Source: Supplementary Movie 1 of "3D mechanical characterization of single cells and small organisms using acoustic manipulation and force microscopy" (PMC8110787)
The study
The authors combine a micro-force sensor with an open-channel device in which air bubbles, trapped in small PDMS cavities, are driven by a piezoelectric transducer. The aim is to handle single lily (Lilium longiflorum) pollen grains and C. elegans worms so that different parts of their surface can be indented and their stiffness measured.

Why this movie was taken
It is part of the basic description of the manipulation device, tested on a single lily pollen grain under acoustic excitation. The grey signal is the grain's own auto-fluorescence; no dye or reporter is described. Hydrated grains measure about 128 by 98 µm. Single panel, seen through an inverted microscope. The movie plays in real time, but no clock is printed and the frame interval is not given. The liquid and the drive settings for this movie are not stated. Scale bar 25 µm.

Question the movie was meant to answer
How do the position and orientation of a pollen grain behave over time in the acoustically driven device?

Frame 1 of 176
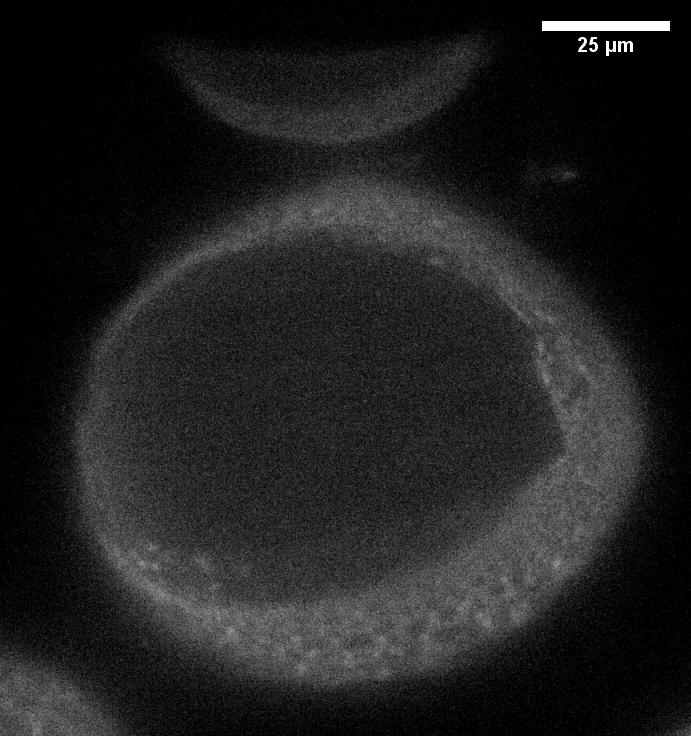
A mature lily pollen grain is a vegetative cell, carrying the male germline inside it, packed in a two-layered wall. The outer exine, made of tough sporopollenin, is sculpted into a network and autofluoresces. The inner intine is pectin- and cellulose-rich and lies exposed at one long aperture, the colpus. In lily this aperture opens as the grain takes up water, accommodating swelling, and the pollen tube usually emerges there. Stiffness may therefore differ between faces, so a force probe needs a grain that can be turned and then held still. The grain is a passive passenger here: oscillating bubbles drive streaming and radiation forces that can trap or rotate it.

This grain looks hydrated and turgid, with a smoothly rounded outline of roughly 110 by 100 µm. Its visible length is below the typical 128 µm, perhaps because the long axis is tilted or the grain is small. It probably presents its colpus to the objective: the large dim area has a sharp edge tapering to a point, as an aperture end would, and is bordered by granular exine. An optical section through dim cytoplasm is a weaker alternative. The faint cap facing the grain's flank, a bright band around a dim field, repeats that flank in miniature; it is probably the grain's reflection in the curved air–liquid surface of the trapped bubble rather than another grain. Two bodies on the side away from it are probably neighbouring grains. One frame cannot show whether the grain is rotating, but its orientation markers are clear.

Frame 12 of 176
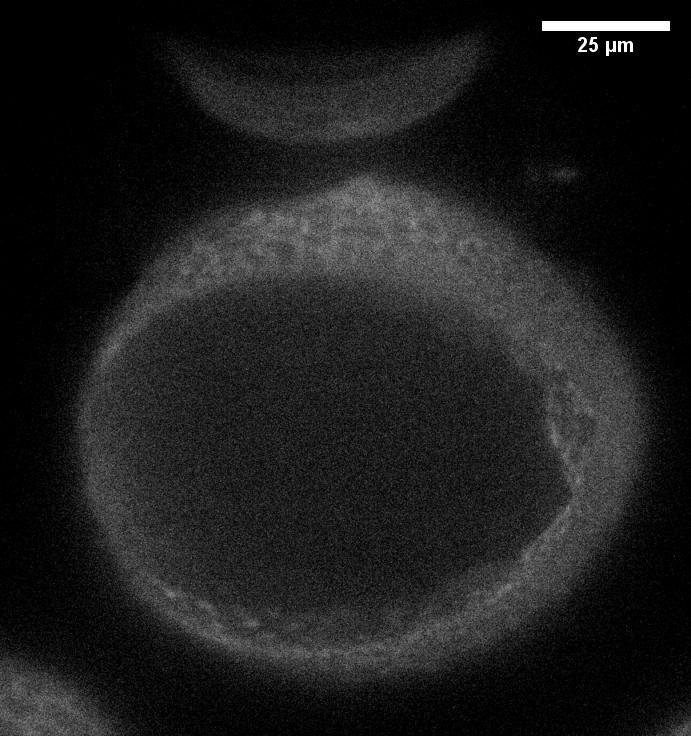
The grain is rolling in place, carried by an outside torque. Its outline barely shifts, while its wall pattern travels steadily across the viewed face, away from the bubble. On the side facing the bubble, netted exine rolls into view and its band widens; the band in the bubble's mirror image widens with it. On the opposite side, the exine turns out of sight and its band thins. The tapered tip of the dim area and the granules along its margin travel the same way, the tip by about 8 µm. If these lie on the surface, the grain has turned roughly 10–20° about an axis close to its visible long axis. The two neighbouring grains slide only 2–3 µm, both in the same direction along that axis, so they do not account for the roll.

Because the dim area's border moves with the exine, it is probably the colpus, as first suggested; a section through dim cytoplasm would not shift this way. Focus drift would not widen one side while narrowing the other. Acoustic microstreaming from the bubble probably supplies the torque, since a pollen grain has no motility. Nothing suggests swelling or germination.

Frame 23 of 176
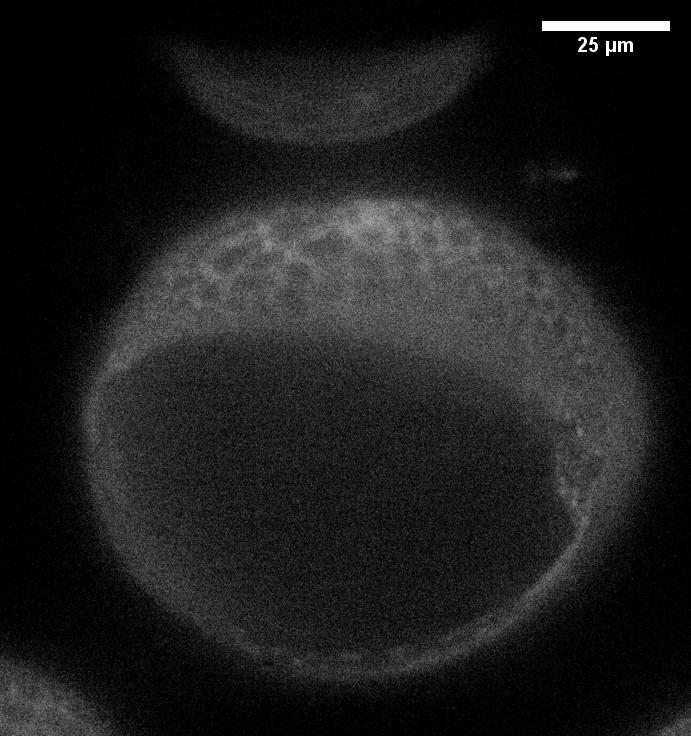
The grain keeps rolling about the same axis at a fairly even pace, so the acoustic drive is probably turning it steadily against viscous drag. The colpus margin nearest the bubble moves about 11 µm across the face, and the colpus tip follows by about 5 µm. On a roughly 100 µm wide grain, this suggests another 10–20° of turn. The opposite granular margin slips almost out of sight over the far rim, so the aperture is increasingly facing sideways.

The incoming exine is now seen less obliquely, and its net opens into separate meshes (lumina), some about 6 µm wide, bounded by brighter ridges (muri). A small hump that stood about 4–5 µm proud of the grain's outline flattens as that wall patch rolls onto the viewed face, and it proves to be a bright patch among the meshes; this fits a rigid raised feature changing orientation better than wall deformation. The bubble's mirror image shows a bright spot opposite the same patch. The grain stays confined near its original position; most of the apparent retreat of its rim from the bubble is this hump turning inward.

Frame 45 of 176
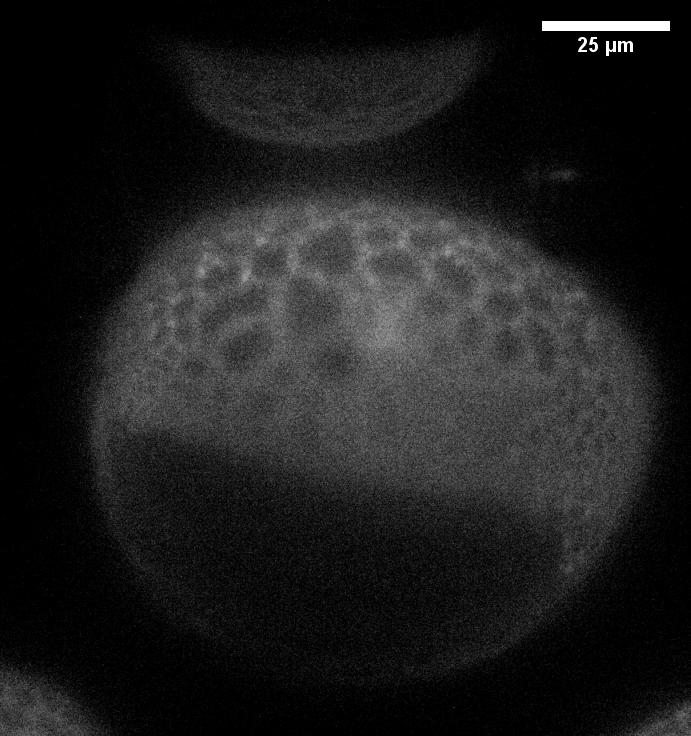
The grain continues to roll as a rigid body, replacing its colpus with exine on the viewed face. Lumina keep their arrangement as they travel 21–23 µm, while the near colpus margin advances about 27 µm; both fit a further 30–40° of turn. The lumina move faster toward mid-face, as steady rotation of a curved surface predicts, so the acoustic torque need not have increased. The far exine margin has almost disappeared, leaving the colpus turned well to the side, while the grain shifts only 1–2 µm.

The rolling exposes the exine's architecture: muri with bright junctions enclose lumina up to about 11 µm across, with finer meshes toward the grain's ends. Foreshortening contributes, but some of the grading is probably real. The bright patch rides onto the face with its meshes, so it is fixed to this wall. The apparently smooth band beside the colpus is probably partly out of focus, because lumina soften as they enter it. Nothing suggests that the wall is deforming.

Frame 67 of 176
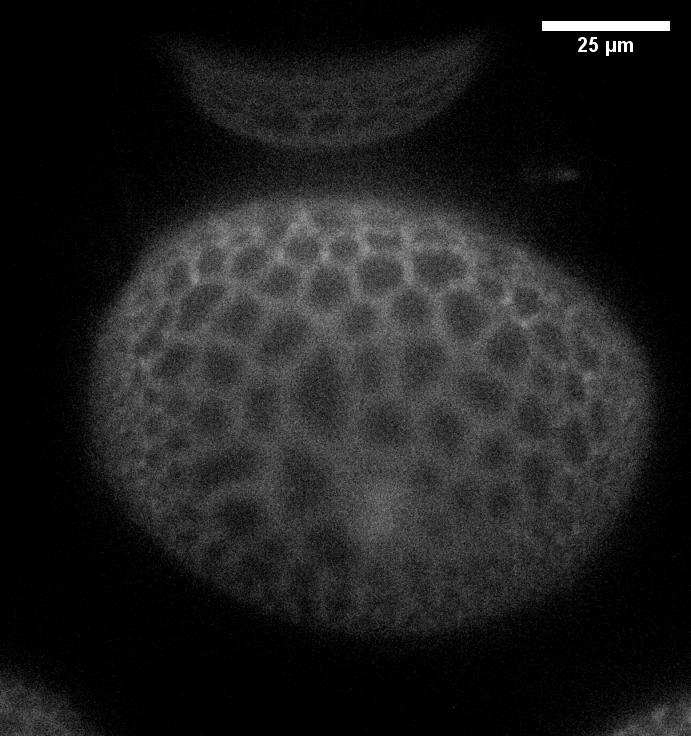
The grain keeps rolling the same way and carries its colpus completely out of sight, so exine now fills the viewed face. The large lumen travels about 28 µm toward mid-face while keeping its neighbours, which fits another 40–50° of turn and a total of roughly 90–130°. The roll has quickened: the wall crosses mid-face at about 1.2–1.3 µm per frame until about frame 54, then at about 1.7 µm per frame. Torque or drag may depend on which face the grain turns to the streaming, or the drive may have changed; the movie cannot tell.

The wall beside the colpus now shows faint lumina where it had looked smooth, supporting the earlier view that defocus had hidden its net. The bright patch still travels with these meshes, so it belongs to the grain, perhaps denser wall or adhering pollenkitt.

The visible outline narrows across the roll from about 97 to 85 µm, after a minimum near 77 µm, while its length stays near 110 µm. As the narrowing begins, a very faint dome still completes the full outline beyond the exine edge, so the unlit colpus projects there and no water loss is needed. The bubble's mirror image now carries a net of its own, in step with the exine turning past it.

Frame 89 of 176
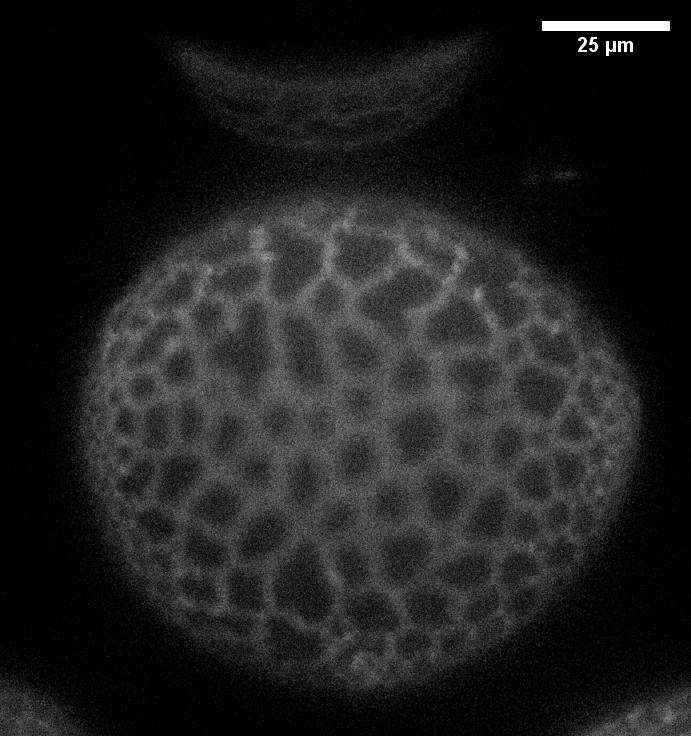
The grain keeps rolling the same way and now shows mainly the face opposite its colpus. Recognisable lumina travel about 33–37 µm across mid-face with their neighbours intact, so another 35–45° of turn fits, at a steady pace of about 1.7 µm per frame and reaching roughly 125–175° in total. The bright patch rides with its meshes to the far rim, where it again raises the outline, confirming that it is a raised feature of this grain.

The lit outline widens again across the roll, from about 85 to 97 µm, while its length stays near 109 µm. This reversal argues against water loss: with the colpus turned away from the objective, fluorescent exine now reaches both rims, whereas before an unlit colpus had occupied the far one. Slight flattening of the grain could add to this.

Small lumina about 6 µm wide sit at mid-face while lumina up to about 15 µm roll in, so mesh size truly varies rather than merely being foreshortened. The bubble's mirror image changes its net in step, showing the same meshes as they pass the side facing it.

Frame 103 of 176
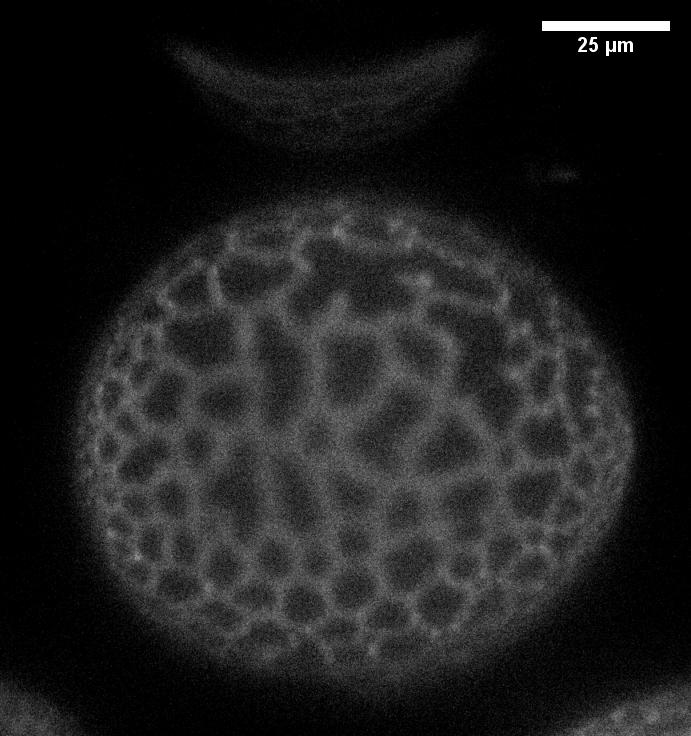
The grain keeps rolling the same way and gradually faster, its wall now crossing mid-face at about 2 µm per frame, having passed through roughly half a turn. Recognisable lumina travel about 22–28 µm with their neighbours intact, which fits another 30–40° and a total of about 155–215°. The bright patch lifts the far rim by about 3 µm as it passes and then goes out of sight, so it is a raised lump on the wall. The grain stays trapped, shifting only about 1 µm, although the neighbouring grain on the far side slides about 1 µm per frame-quintet along the roll axis without rolling. The turning grain's length holds near 109 µm and its width near 96 µm, so nothing suggests water loss or swelling.

The incoming exine has a more open net: some lumina run together, and muri end as free stubs between them. Because these stubs ride with the net, the reticulum is probably incomplete here; a mural segment too dim or out of focus to see is the alternative. In the related L. formosanum, scanning electron microscopy shows exine that is reticulate or irregular-rugulate (PMC3909241). Muri also soften toward mid-face, probably as they leave the focal plane, so this is not a wall change. The bubble's mirror image fades because a dimmer stretch of wall now faces it.

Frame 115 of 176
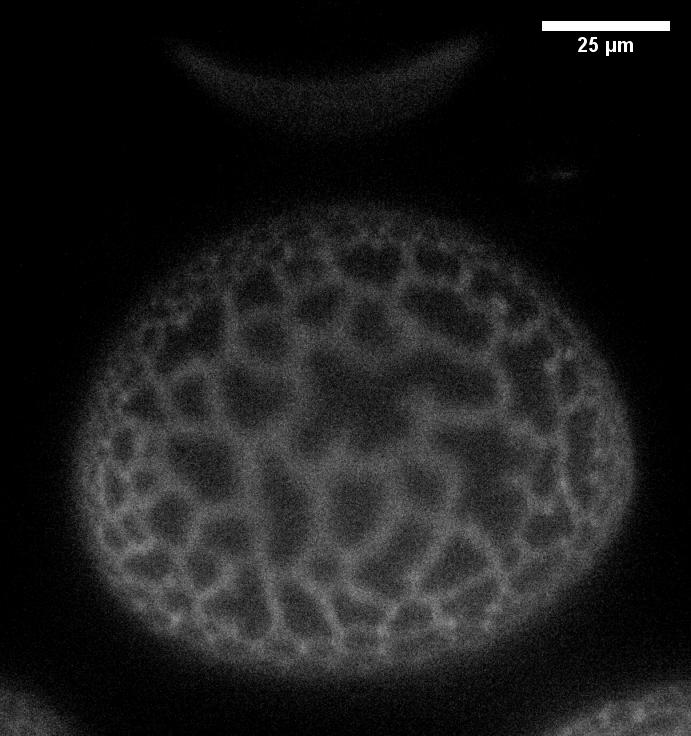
The grain keeps rolling as a rigid body and is still quickening, to about 2.3 µm per frame at mid-face, nearly twice its opening pace, bringing the open part of its exine net to mid-face. Lumina travel about 24–27 µm with their neighbours intact, fitting another 30–35° of turn and a total of roughly 185–250°. The grain stays trapped, so the streaming torque still turns it without carrying it away.

The merged lumina keep their gaps and free mural stubs from the sharply focused, oblique view to the face-on one. This strengthens the case that the reticulum is truly incomplete here, rather than having segments lost to defocus. Behind this patch comes a finer net, grading into tiny granular meshes at the rim. Foreshortening contributes, but the finer net may mark the approach to the colpus, whose margin was also granular.

The outline's widest part shifts about 5 µm with the roll while its length holds, fitting an asymmetrical grain changing orientation rather than wall deformation. The bubble's mirror image loses its visible net as this fine, dim exine turns to face it.

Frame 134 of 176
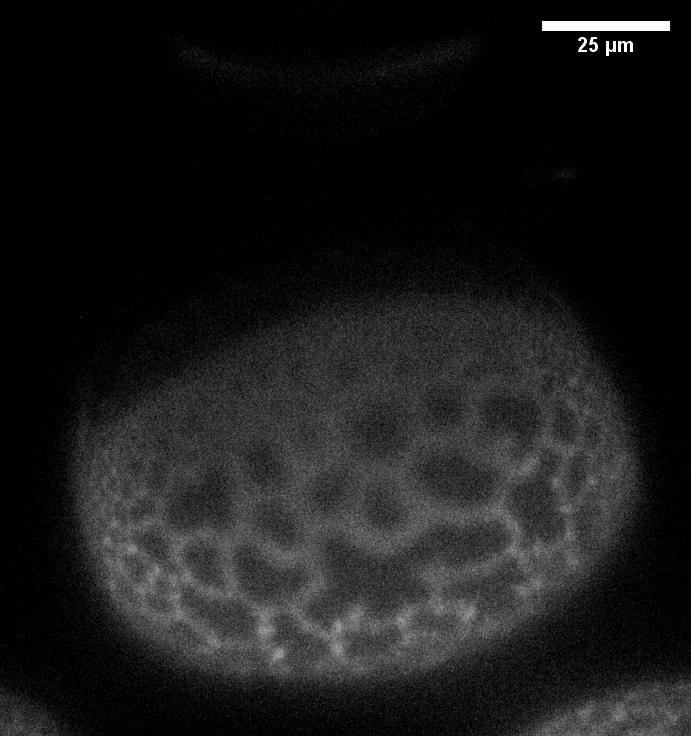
The grain keeps rolling in the same direction and is bringing its colpus back into view, so the acoustic torque is carrying it toward a full revolution. Recognisable lumina travel about 31–36 µm with their neighbours intact, fitting another 40–50° and a total near 225–300°. The pace does not hold: the wall crosses mid-face at about 2.3 µm per frame until frame 120, drops to about 1.2 µm per frame within two or three frames, and settles near 1.5. At this scale viscous drag leaves almost no inertia, so the grain slows as soon as torque or drag changes. The drop comes as the colpus side turns toward the bubble, so orientation may matter, but a change of drive or of the bubble surface cannot be excluded.

The exine now ends along a slanting edge on the side facing the bubble, with a dim area and faint traces of an outline beyond it. This is probably the colpus margin that earlier slipped first over the far rim. The finer net was indeed the approach to the aperture. The edge appears at one end of the grain and then extends along it, suggesting that the margin lies oblique to the roll axis.

The bright profile narrows from about 92 to 77 µm, but the far rim and the 110 µm length hold, so dim aperture replacing fluorescent exine explains this better than shrinkage or drift. The bubble's mirror image nearly vanishes at the same time, as expected if unlit colpus now faces it.

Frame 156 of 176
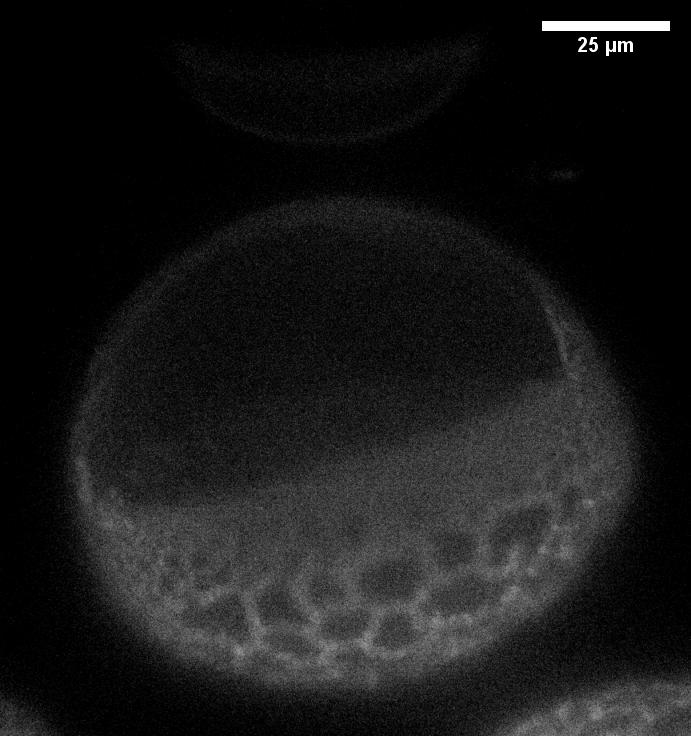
The grain is rolling its colpus back onto the viewed face, so the acoustic torque has carried it most of the way round. The colpus margin advances about 27 µm across the face and recognisable lumina travel 23–30 µm, which fits another 35–40° and a total near 260–340°. The wall crosses the face at about 1.5 µm per frame at first and about 1.2–1.3 later, close to the opening pace. Perhaps torque or drag varies with the orientation of this asymmetrical grain.

A thin fluorescent rim now closes around the dim aperture, restoring the width to about 96 µm. This confirms that the narrower profile was unlit colpus, not shrinkage. The rim thickens slightly on the side facing the bubble, probably because the opposite exine margin is starting to return; the bubble's mirror image likewise regains a thin bright edge around a dim field. Near one end, a bright line meets the margin at a point, resembling the tapered colpus tip seen at the start.

Lumina sharpen as they near the far rim, while the band beside the colpus stays blurred, again favouring defocus over bare wall. The grain remains trapped, with no sign of a pollen tube.

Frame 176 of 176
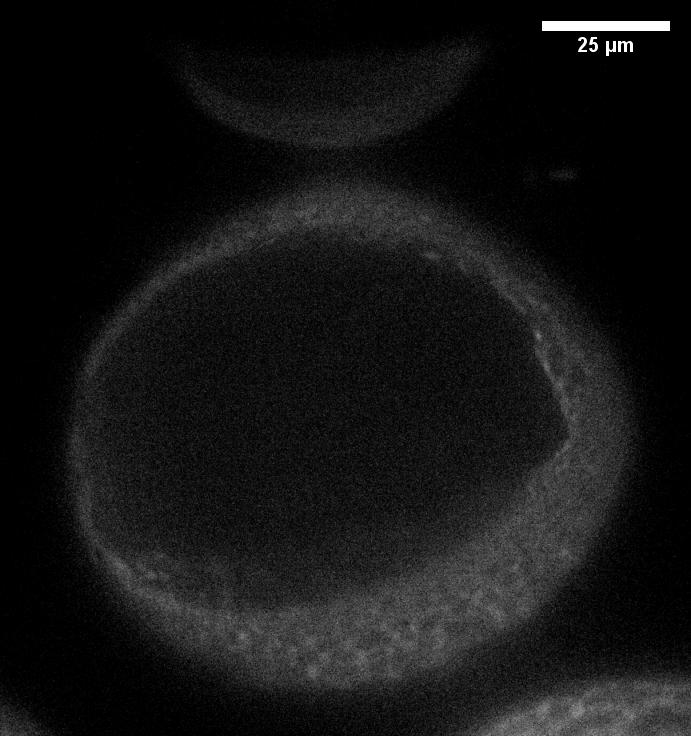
The grain rolls its colpus round to face the objective again, so the acoustic torque has carried it through about one full revolution in the same direction. The colpus margin travels about 23–28 µm away from the bubble, fitting another 35–40° at a pace close to the last interval. Coarse lumina pass over the far rim, leaving finer, granular exine beside the aperture. On the bubble's side, returning exine thickens to about 10 µm, and the band in the bubble's mirror image widens with it. The dim colpus again tapers to a sharp tip between its two margins, as at the start.

This return supports a total near 350°, toward the upper end of the summed estimates. The outline is back to roughly 110 by 99 µm, so its earlier narrowing and widening reflected orientation, with no sign of lasting swelling, water loss or germination. In this matched pose the colpus is about half as bright as at the start and the exine roughly a quarter dimmer, probably from photobleaching rather than a wall change. The trap thus holds position while exposing wall and aperture in turn, as probing different faces requires.

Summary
An acoustically driven bubble probably sets up streaming that turns this lily pollen grain, which has no motility of its own. The grain behaves as a nearly rigid body, with its sculpted exine and open colpus serving as natural orientation marks. At frame 1 the colpus faces the objective. The grain then rolls about an axis near its visible long axis, carrying the colpus sideways by frame 45 and out of sight by frame 67. The opposite, fully netted face is in view at frame 89. The colpus margin returns by frame 134, and at frame 176 the tapered colpus tip lies about 3–4 µm short of its starting position, so the grain has made nearly one full turn, averaging roughly 2° per frame. Its centre stays within about 5 µm, while two neighbouring grains slide 20 µm or more in one direction without visibly rolling. The outline changes with orientation, mainly because the colpus is unlit, but recovers, with no lasting swelling, shrinkage or germination. The faint cap beside the grain is its mirror image in the bubble surface, not another grain: it brightens, fades and changes pattern in step with the wall facing it.

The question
The grain keeps its position and changes its orientation continuously, in one direction, through about one revolution. The movie answers this clearly for this grain: frames 1, 45, 89, 134 and 176 show successive faces, and the match between frames 1 and 176 closes the cycle. It answers only partly on speed and control. The pace is not even: the wall crosses mid-face at about 1.2–1.3 µm per frame early on, 1.7 from about frame 57, and 2.3 by frames 112–120, then falls to 1.2–1.5 within two or three frames and ends near the opening pace. Orientation-dependent torque or drag, or a changed drive, could explain this. No frame interval is given, so the true rate is unknown. With no drive-off period, the acoustic cause is inferred from the setup. Stopping at a chosen orientation is not shown.

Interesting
The exine net varies around the grain: meshes are fine near the ends and colpus, while some lumina merge around incomplete muri (frames 103–134). This could reflect uneven wall patterning during development, and might alter local stiffness. I am fairly sure of the size variation, moderately sure of the gaps. Confocal stacks or electron microscopy, paired with indentation of the same sites, would test this.

The colpus gapes widely and shows only one sharp tip (frames 1, 176). It may be fully opened by hydration, with tilt or true asymmetry hiding the other tip. Its identity is likely; the asymmetry is uncertain. Intine staining, 3D imaging and an osmotic series would help.

A bright patch stands 3–5 µm proud of the wall: it is a hump on the rim nearest the bubble in frames 1–16, rides with the net across the face, and lifts the far rim at frames 86–96. It could be a clump of pollenkitt, other adhering material or thickened sporopollenin; I cannot choose. Spectral imaging before and after a lipid-solvent wash could distinguish them.

